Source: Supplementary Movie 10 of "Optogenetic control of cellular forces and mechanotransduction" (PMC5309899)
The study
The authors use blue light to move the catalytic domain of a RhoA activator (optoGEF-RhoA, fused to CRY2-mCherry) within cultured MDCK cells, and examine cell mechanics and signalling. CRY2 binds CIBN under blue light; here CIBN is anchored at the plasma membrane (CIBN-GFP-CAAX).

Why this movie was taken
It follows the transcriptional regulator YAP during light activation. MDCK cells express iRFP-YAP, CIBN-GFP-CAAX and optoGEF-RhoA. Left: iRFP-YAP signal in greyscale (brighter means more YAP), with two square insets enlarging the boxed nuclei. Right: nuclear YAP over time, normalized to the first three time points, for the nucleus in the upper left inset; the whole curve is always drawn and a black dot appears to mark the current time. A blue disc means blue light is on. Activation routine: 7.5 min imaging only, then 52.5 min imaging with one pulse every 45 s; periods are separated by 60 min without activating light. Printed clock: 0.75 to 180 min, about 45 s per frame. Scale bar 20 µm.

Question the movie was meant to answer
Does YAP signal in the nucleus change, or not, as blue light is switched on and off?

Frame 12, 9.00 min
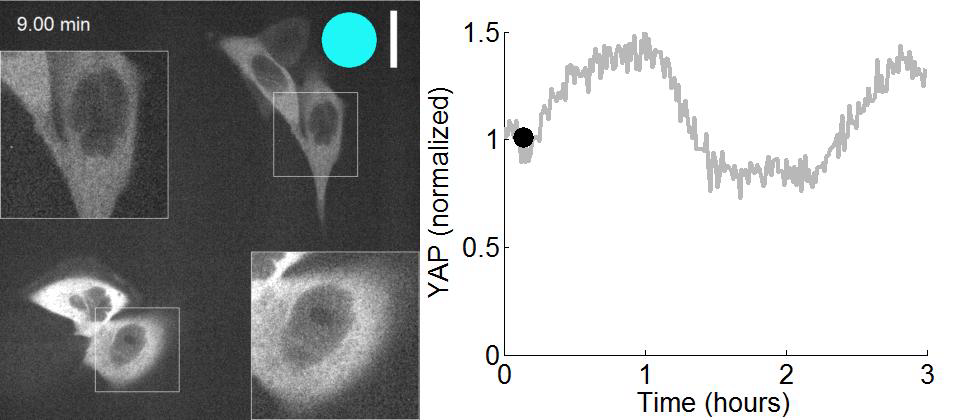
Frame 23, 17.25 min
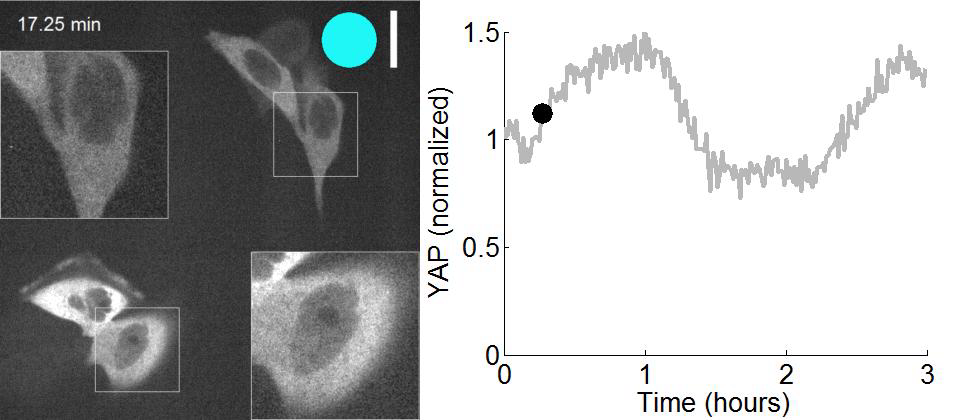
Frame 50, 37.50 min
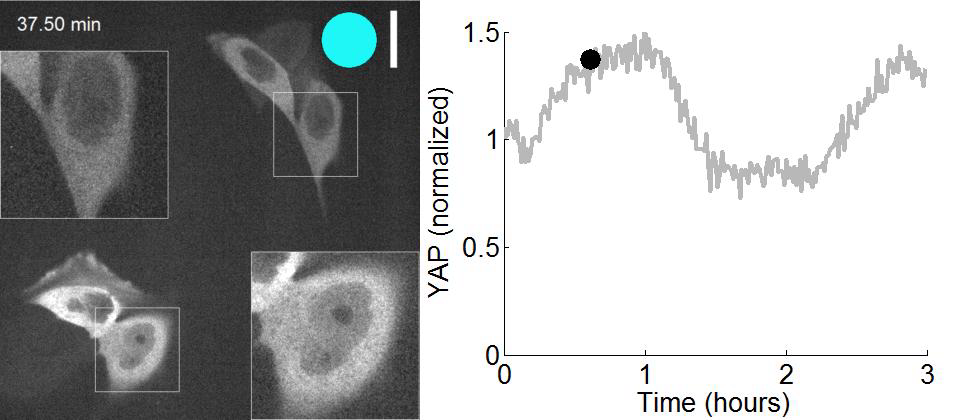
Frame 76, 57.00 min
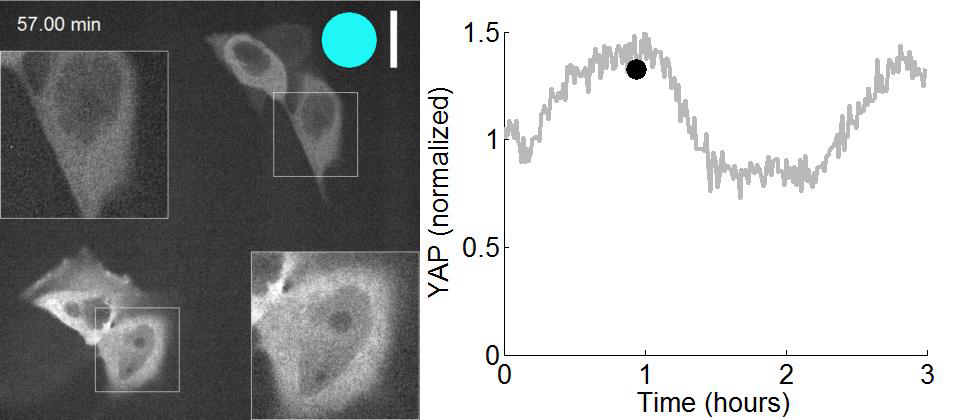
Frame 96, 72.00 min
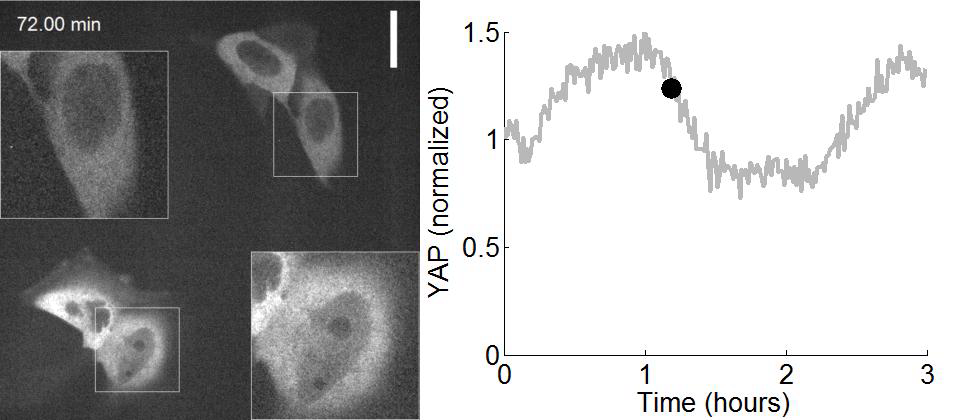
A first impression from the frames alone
One cell grows a ruffled protrusive sheet in both light periods and loses it in the dark. Frames: a faint margin is present before light. It begins to brighten and widen about 2 min into the first light period, becomes a broad sheet by 40-60 min, dims from about 65 min and is back to a faint border by about 88 min. It regrows from about 131-133 min and ends larger, with pointed and knobbed projections. The thick cell body dims while the sheet is wide and brightens again in the dark, so cytoplasm probably moves between body and margin. Established: RhoA activation is mostly linked to contraction, but RhoA also acts at protruding edges through formins, and a strongly recruited RhoA activator, ARHGEF11, has been reported to drive protrusion through Cdc42 in other cells (PMC12113259). Inference: in this cell the tool may drive protrusion, perhaps because its expression is high. It is one cell, and the other cells do not make such a sheet. iRFP-YAP brightness does not report optoGEF level.

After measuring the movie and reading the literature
Light makes one cell's thin edge ruffle, reversibly
In one of the kidney cells filmed, a light switch built to make cells contract is followed, in both light periods, by ruffling and thickening of a thin edge that was already there, and the thickening fades in the dark.

The decisive tests are absent: no cell without the GEF domain is shown, and neither GEF level nor Cdc42 was recorded. What follows concerns one cell.

The bright lower cell carries a thin skirt along its free edge before any blue light. Light comes on at frame 11. Allowing for an upward drift already present, edge brightness rises clearly at frame 16, about 4 min later, and at frame 173, about 2 min after the second onset. Bright spots and a rim appear first, with a darker band behind, and the skirt then fills. After light off at frame 81 the rim falls from about 55 to 18-19 grey levels within about 20 min. So 2 of 2 onsets and 1 of 1 offset follow the light.

The picture of a sheet growing and disappearing is not right. The low-threshold outline gains only 12% and 8%, while the area above a higher threshold nearly doubles from dark to light. The skirt mainly thickens or brightens. Advance is local, about 3 um at the apex and 2 um at the right corner, none on the left; retraction is incomplete. Slow focus drift is unlikely.

Other cells count against a general effect. None of three other free edges in the movie advances with light; the target cell narrows in light, as contraction predicts. In Movie 5 a cell with the membrane tool gains edge area but keeps it in the dark. Cells with the opposite, mitochondrial tool spread under light in 2 of 2 movies, so light-timed spreading is not specific to membrane recruitment.

My preferred reading, inferred at about 0.6, is a tool-driven ruffling response in an existing lamella. Squeezing by contraction may explain the later filling but not readily the rim-first order. Blue light alone stays open: the paper's CRY2-only controls are flat for the RhoA reporter and nuclear YAP, but edges were not scored. Cytoplasm transfer is compatible, not shown, because the body is partly saturated.

The source paper uses Movie 10 only for nuclear YAP. The principle is published: recruited ARHGEF11 DH-PH causes retraction or ruffled protrusion according to expression level in RPE1, and both outcomes in HeLa. What is left is a possible epithelial case in one cell. Scoring edge response against mCherry level, with CRY2-only cells scored alike, would decide it.

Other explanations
1. Contraction of the body pushes cytoplasm into the existing lamella. FOR: footprint changes only 8-12%, body dims as sheet fills; the tool raises traction (Fig. 2). AGAINST: edge spots and rim come before filling, with a darker band behind, and the apex advances. About 0.2 as main cause; may explain the later filling.
2. RhoA at the edge through formins, or a contractile rim. FOR: outline turns polygonal, solidity 0.97 -> 0.91 -> 0.93 -> 0.84. AGAINST: outward movement at points; no actin data. About 0.15, part of the tool-driven share.
3. Blue light alone. FOR: spreading under light with the opposite tool (2 of 2). AGAINST: CRY2-only controls are flat for RhoA reporter (Supp. Fig. 1, n=12) and nuclear YAP (Fig. 5c, n=330), but neither scores edges. About 0.1.
4. YAP moving to the edge without thickening. Cannot be excluded; does not explain the advance. About 0.05.
5. Focus or display. About 0.03.
6. Spontaneous ruffling that happened to match: about 0.1; two onsets and one offset are few.

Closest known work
Nearest, opened: PMC12113259 (passages). Recruited DH-PH of PDZ-RhoGEF (ARHGEF11): about 40% of RPE1 cells protrude with ruffles, 35% retract, 25% mixed; also HeLa; high expression predicts protrusion, through Cdc42 and PH-domain sequestration of RhoA. It cites the present paper among tools that trigger contractility. Same: GEF domain, light recruitment, ruffles, cell-to-cell variation. Left as new: only that one MDCK cell, with the earlier tool and whole-field cyclic light, ruffles in two of two light periods; GEF level unknown.
PMC10724141 (passages opened): endogenous Arhgef11/12 enriched at protrusions and retractions, recruited by Rac; no recruited-GEF sheet.
PMC10393062 (passages opened): p63RhoGEF contracts cells; TIAM1 and ITSN1 spread them.
PMC9989885 and PMC3410878: search abstracts only, not opened.

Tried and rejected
New sheet: rejected, low-threshold area changes 8-12%. Trend-free onset for L1: replaced by a trend-aware one, one frame later. Focus drift: rejected. Frame repeats: none. Pure passive filling: weakened by rim-first order. General response of cells in this movie: rejected, 0 of 3 other edges. Uniqueness to the membrane tool: rejected, Movies 6 and 11 spread too. Signal conservation between body and sheet: inconclusive, saturation and touching neighbour. Movie 3 area measurement: failed, segmentation leaked, not used.

